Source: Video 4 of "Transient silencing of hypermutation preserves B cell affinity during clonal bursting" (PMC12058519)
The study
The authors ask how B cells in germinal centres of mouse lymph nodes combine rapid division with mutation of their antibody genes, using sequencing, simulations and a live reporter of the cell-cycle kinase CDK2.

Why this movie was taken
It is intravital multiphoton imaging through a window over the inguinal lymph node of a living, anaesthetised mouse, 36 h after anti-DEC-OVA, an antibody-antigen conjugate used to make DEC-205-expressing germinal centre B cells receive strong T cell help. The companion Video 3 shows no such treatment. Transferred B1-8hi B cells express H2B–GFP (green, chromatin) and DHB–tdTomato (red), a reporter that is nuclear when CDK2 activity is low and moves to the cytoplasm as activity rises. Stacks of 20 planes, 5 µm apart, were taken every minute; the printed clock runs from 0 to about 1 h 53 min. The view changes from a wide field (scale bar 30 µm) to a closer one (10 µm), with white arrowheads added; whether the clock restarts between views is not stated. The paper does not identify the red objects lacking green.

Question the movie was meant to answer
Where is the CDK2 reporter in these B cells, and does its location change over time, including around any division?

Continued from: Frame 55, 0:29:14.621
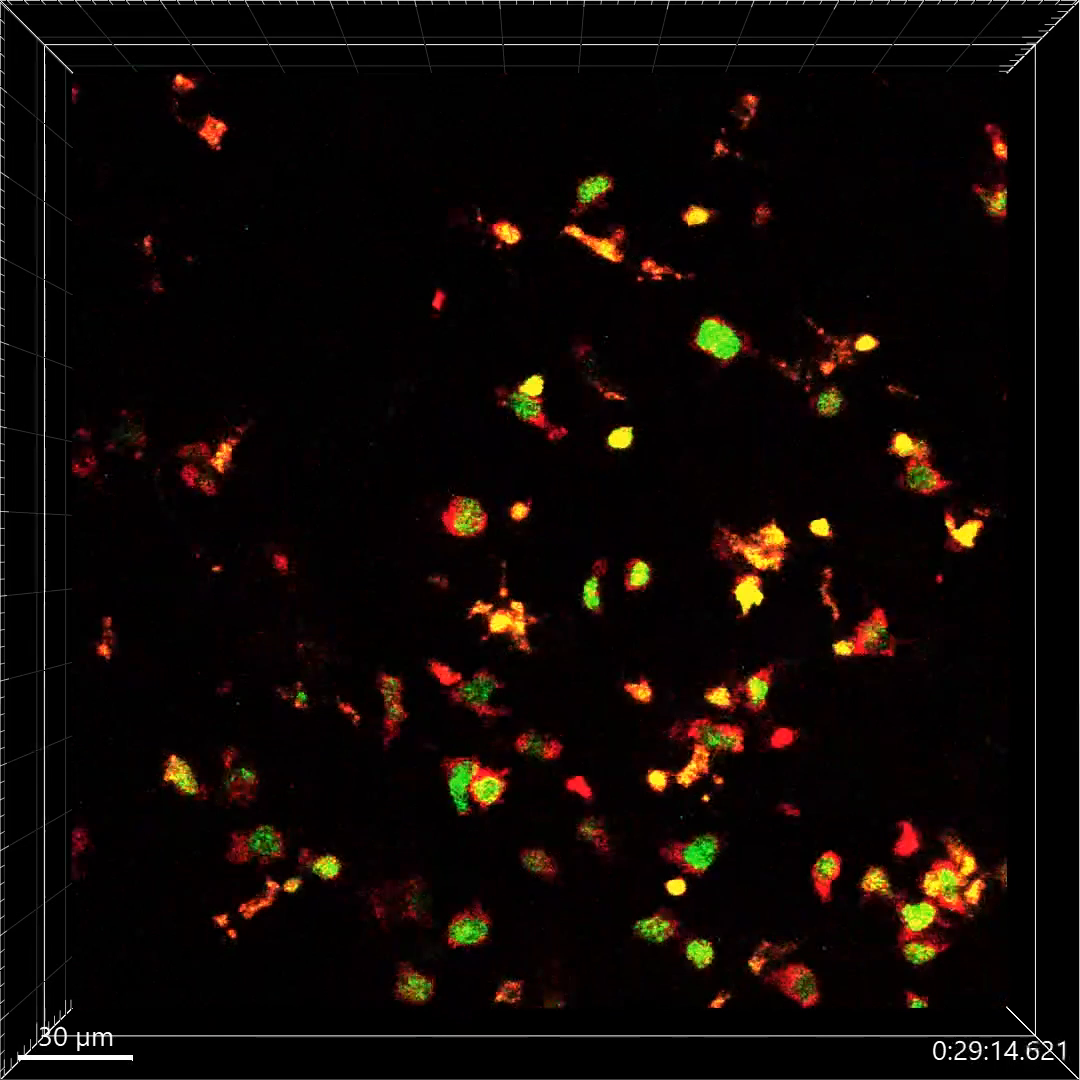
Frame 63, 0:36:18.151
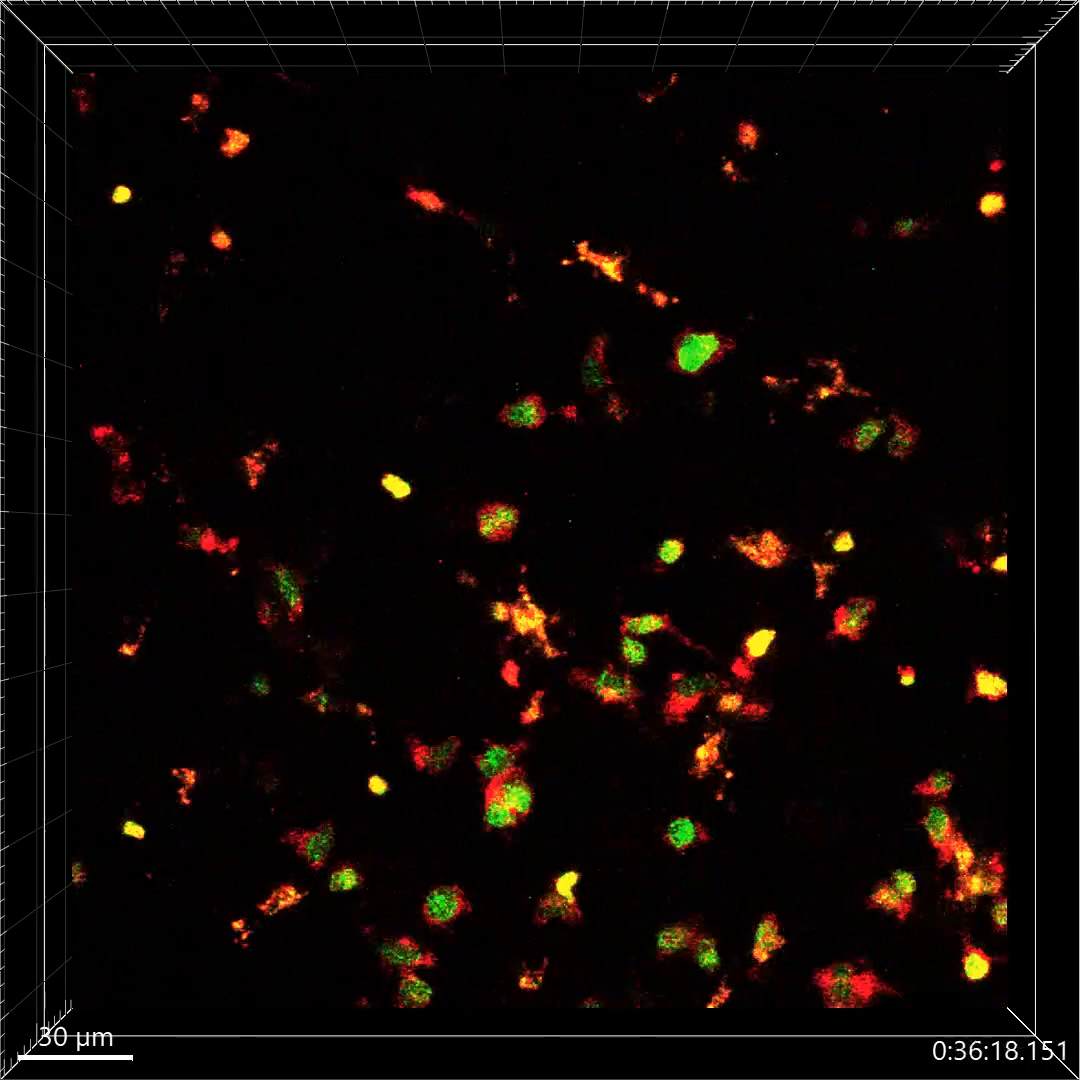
The possible daughter cells separate through migration, and their reporter does not settle into a clear shared CDK2 state. They move from roughly 13 µm to nearly 30 µm apart by 33 minutes. At 36, the upper candidate keeps a small, H2B–GFP-rich nucleus overlain by DHB–tdTomato, with little complete rim. This weakens my suggestion of a return to CDK2 activity; intermediate activity or cell rotation would also fit. The lower one is now harder to identify because another B cell, trailing a thin tdTomato-labelled tail, came alongside by 35 minutes. Their paired nuclei reflect a meeting, not a second division.

The other small pair spreads apart and then closes to about 10 µm, as expected of independently crawling cells. The large H2B-marked cell elongates and recovers with its reporter still outside the nucleus. Just above the central branched cell, a rounded B cell changes from a partial reporter rim to mixed signal. This could precede mitosis, but its chromatin has not visibly split and changing depth remains possible.

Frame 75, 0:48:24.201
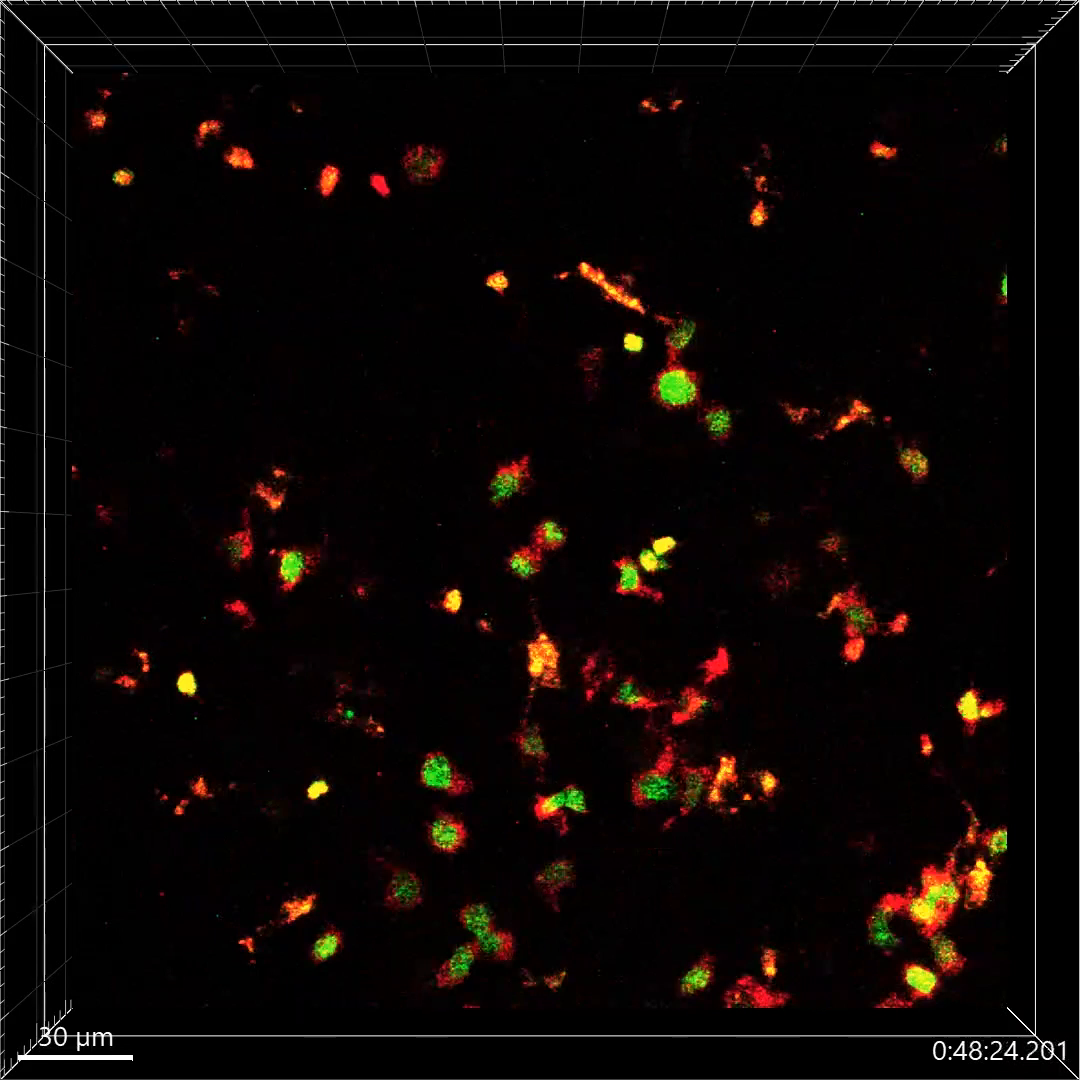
The rounded B cell above the central branched cell very probably divides, giving the clearest candidate division so far. From 36 to 46 minutes it stays round, with DHB–tdTomato mixed across the H2B–GFP area, as expected if the nuclear envelope has broken down and the reporter can mix without a fall in CDK2 activity. A compact body touches it around 42 minutes but has moved away by 46, when the cell stands alone. By 48 minutes two small, similar H2B-marked nuclei lie about 10 µm apart in its place. No metaphase plate or separating chromatin was resolved, so the split itself is inferred.

Both probable daughters carry much of their reporter beside and between the nuclei. Within about two minutes of separation, this may mean only that re-formed nuclei have not yet imported it; whether CDK2 falls or stays active depends on the coming minutes.

The large H2B-marked cell remains undivided with its reporter rim; the smaller cells now flanking it are separate neighbours.

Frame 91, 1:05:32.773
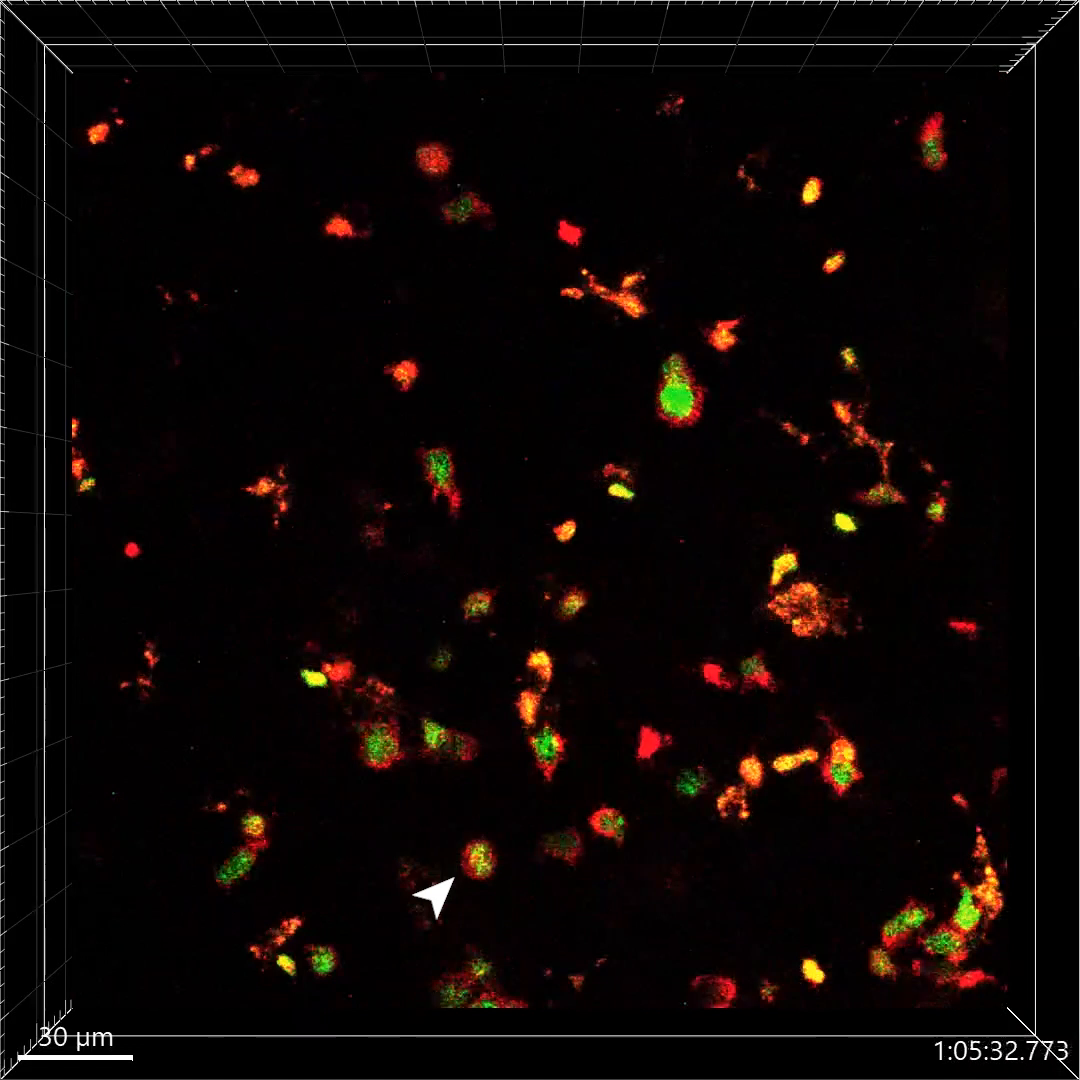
The two probable daughters gain reporter over their nuclei, the clearest reporter movement so far, and reach a low or intermediate CDK2 state. They drift apart gradually, from about 10 to 25 µm. The right-hand one moves slowly enough to follow, while the left-hand one's track is less certain. From 48 to 52 minutes DHB–tdTomato is at least as strong around the right-hand H2B–GFP nucleus as over it; by 56–60 minutes it is stronger over it, and at 65 minutes only about half as strong around both nuclei. Nuclear re-import as CDK2 activity falls after mitosis would explain this, though cytoplasm lying over small nuclei could add to the signal.

The newly arrowed B cell probably corresponds to a nearly stationary cell that had a reporter rim at 48 minutes. Its reporter is still about twice as strong around the nucleus at 1:03, then mixed through the H2B area of a rounded cell at 1:05. A shift within two minutes fits nuclear envelope breakdown at the start of mitosis better than a fall in CDK2 activity, though the cell has not divided.

The large H2B-marked cell becomes pear-shaped, by squeezing or an overlapping neighbour, and keeps its rim. One compact body stretches into a thin dumbbell, which shows that it deforms but not whether it is alive.

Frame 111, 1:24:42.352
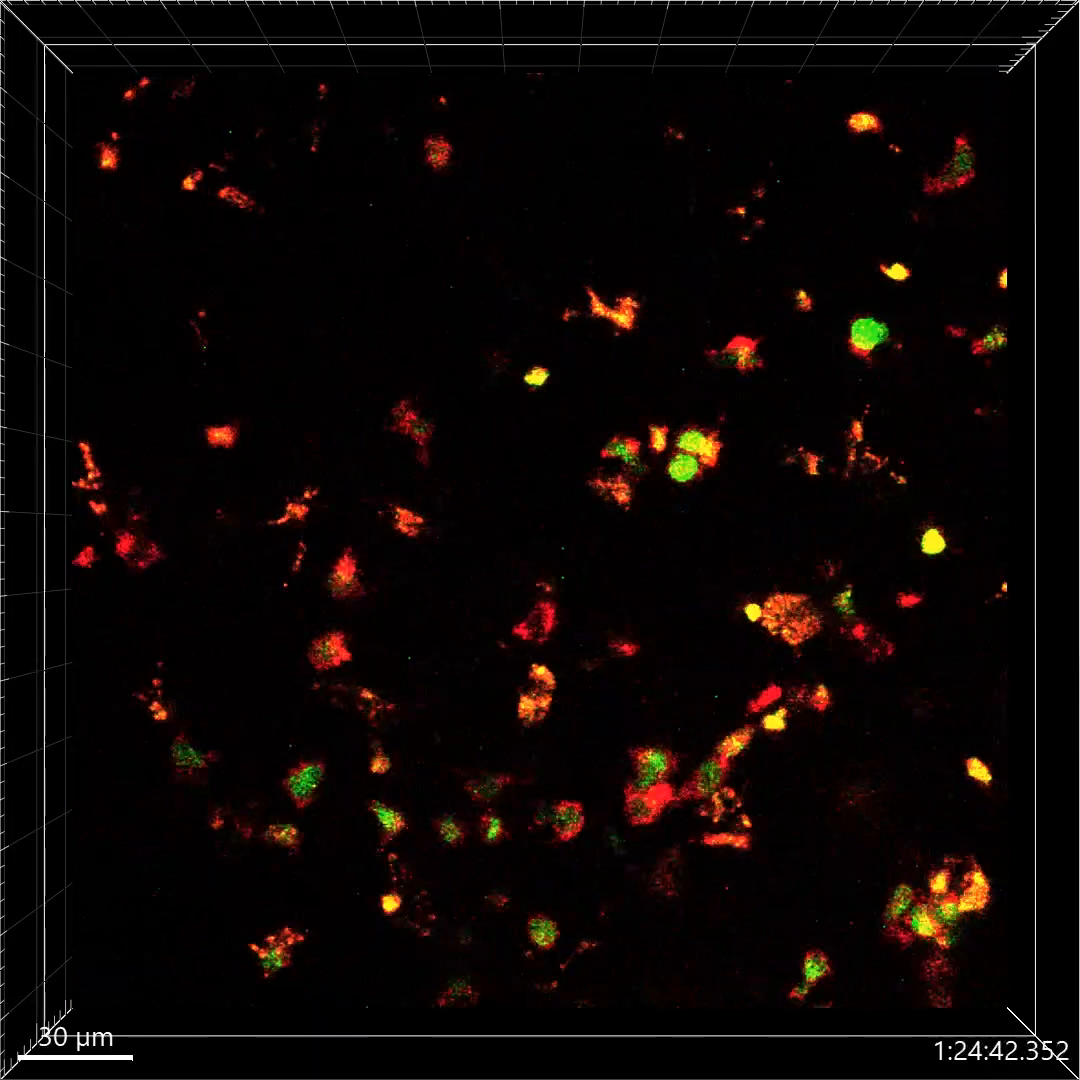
The large H2B–GFP-rich B cell, which kept its reporter rim for over an hour, now very probably divides, as expected after prolonged CDK2 activity through S and G2. It still has a rim when arrowed at 1:08, but by 1:10 DHB–tdTomato is mixed with the chromatin, consistent with nuclear envelope breakdown. From 1:10 to 1:16 the chromatin curves into a ring around a reporter-filled centre, as a prometaphase ring or a plate seen end-on would. A dimmer neighbour, at first above it, lies against its side at 1:16 and has its own nucleus, so the earlier pear shape probably came from overlap. The single chromatin mass at 1:18 becomes two by 1:20, and by 1:24 two smaller, round nuclei lie about 7 µm apart. Reporter overlaps both, but adjacent bright cells could add signal, so their CDK2 state cannot yet be judged.

The first arrowed cell very probably divides at almost the same time. It stays round, mixed and nearly stationary to 1:18. By 1:20 two small H2B-marked nuclei lie about 10 µm apart in its place, and they remain about 11 µm apart at 1:24. Its split therefore comes roughly 13–17 minutes after the reporter first mixed, a plausible length for mitosis. No chromosome plate was resolved, so this split is inferred.

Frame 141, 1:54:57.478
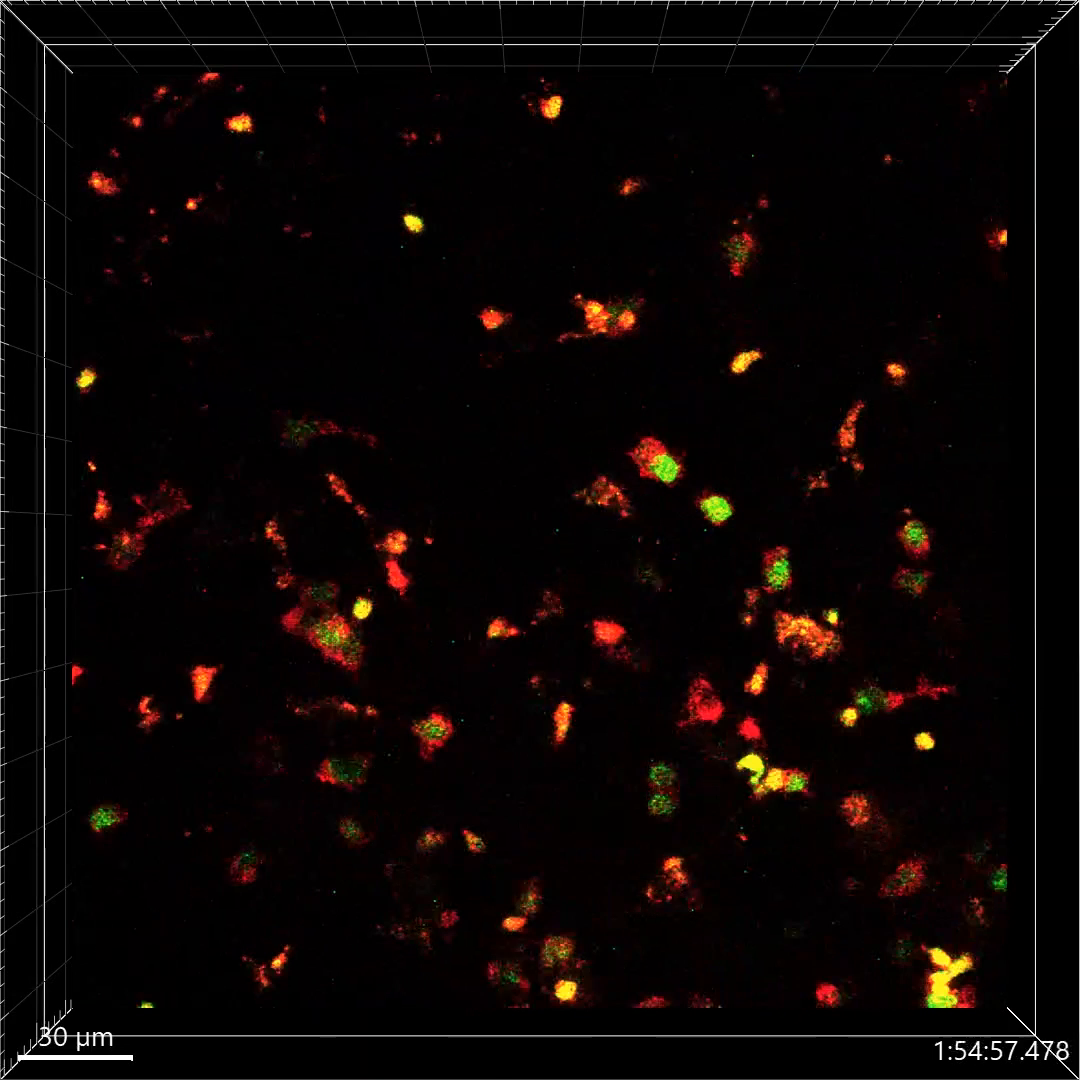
Another helped B cell very probably divides, and the large cell's probable daughters show no clear early return to high CDK2 activity. The newly arrowed cell stays nearly in place, becoming broad and round by 1:48 with DHB–tdTomato mixed across its H2B–GFP area, as expected once the nuclear envelope breaks down. By 1:53 two small, similar nuclei lie one above the other there, still about 8 µm apart at 1:54. Chromatin separation was not resolved, and an H2B-labelled neighbour lay close at 1:44 and probably again at 1:50. Neither nucleus has a strong reporter rim, but it is too soon to read their CDK2 state.

The large cell's probable daughters separate to about 10 µm by 1:36 and 15 µm by 1:39, which strengthens the case for division. Both remain H2B-rich, with reporter weaker around the nuclei than over them, compatible with low or intermediate CDK2 activity. One dims around 1:43–1:45, probably by leaving the depth shown, so the later tracks are less certain. At 1:54 one likely daughter still has mixed signal, while the other abuts a reporter-rich mass, either its own cytoplasm as CDK2 rises or a neighbour. Neither a pause nor continued cycling can be excluded.

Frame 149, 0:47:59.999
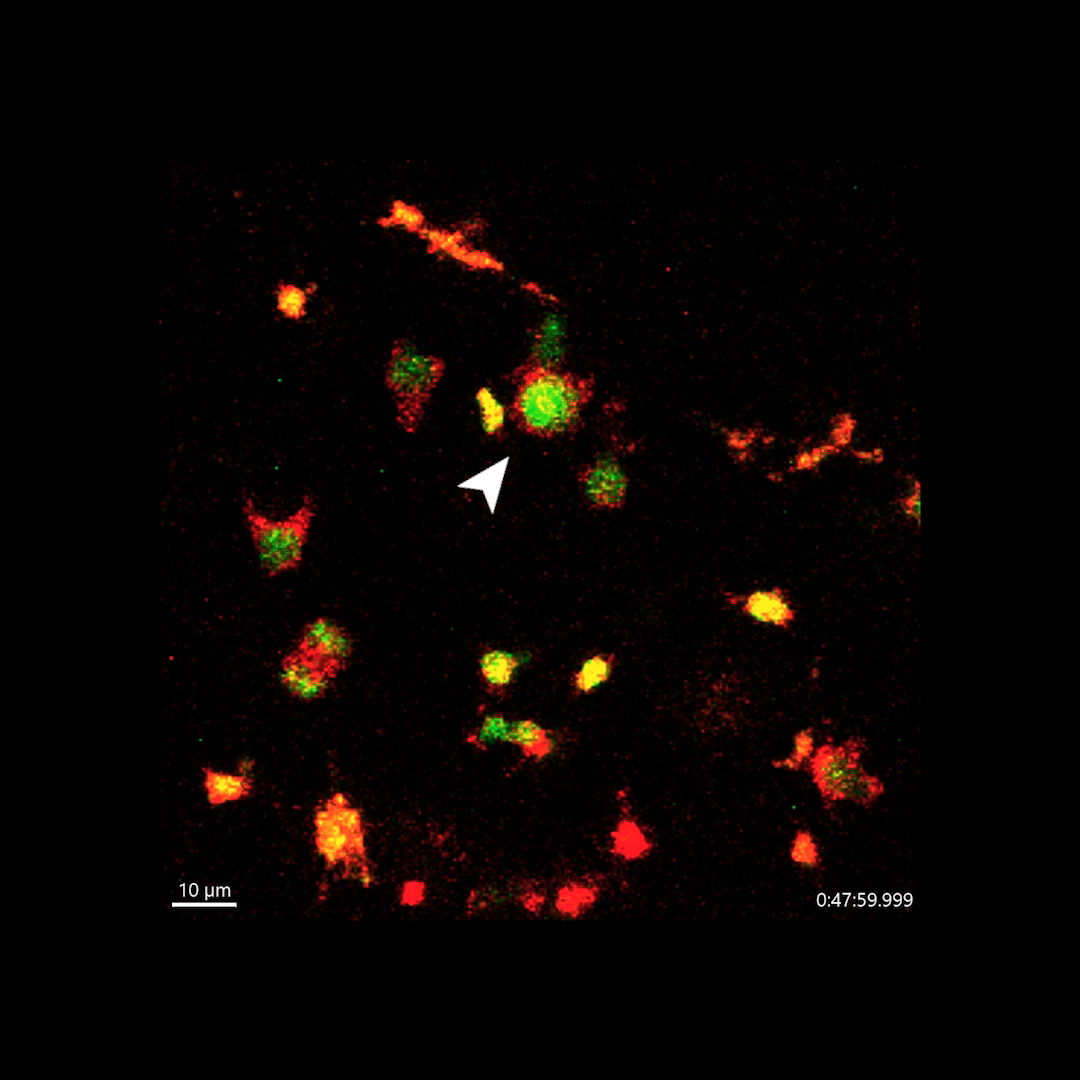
The large cell's probable daughters still show no return to high CDK2 activity, about half an hour after their division. By 1:57 the reporter-rich mass that abutted one of them has moved off with its own dimmer H2B–GFP nucleus, so it was a neighbour and not cytoplasm refilling as CDK2 rose. This leaves two round, H2B-rich nuclei about 14 µm apart, with DHB–tdTomato roughly half as strong around them as over them and no rim. Low or intermediate CDK2 activity would fit, provided the crowded tracks are right; half an hour without a rim does not by itself show a pause. The newest probable daughters remain side by side, still too early to judge.

The closer view steps back to 48 minutes on its clock. The arrowed B cell has a large, round H2B-marked nucleus enclosed by a reporter rim, as expected of high CDK2 activity in S or G2 before division. It resembles the large cell before it divided, but the views' clocks do not match exactly, so its identity is only probable. The compact body beside it looks like a separate object.

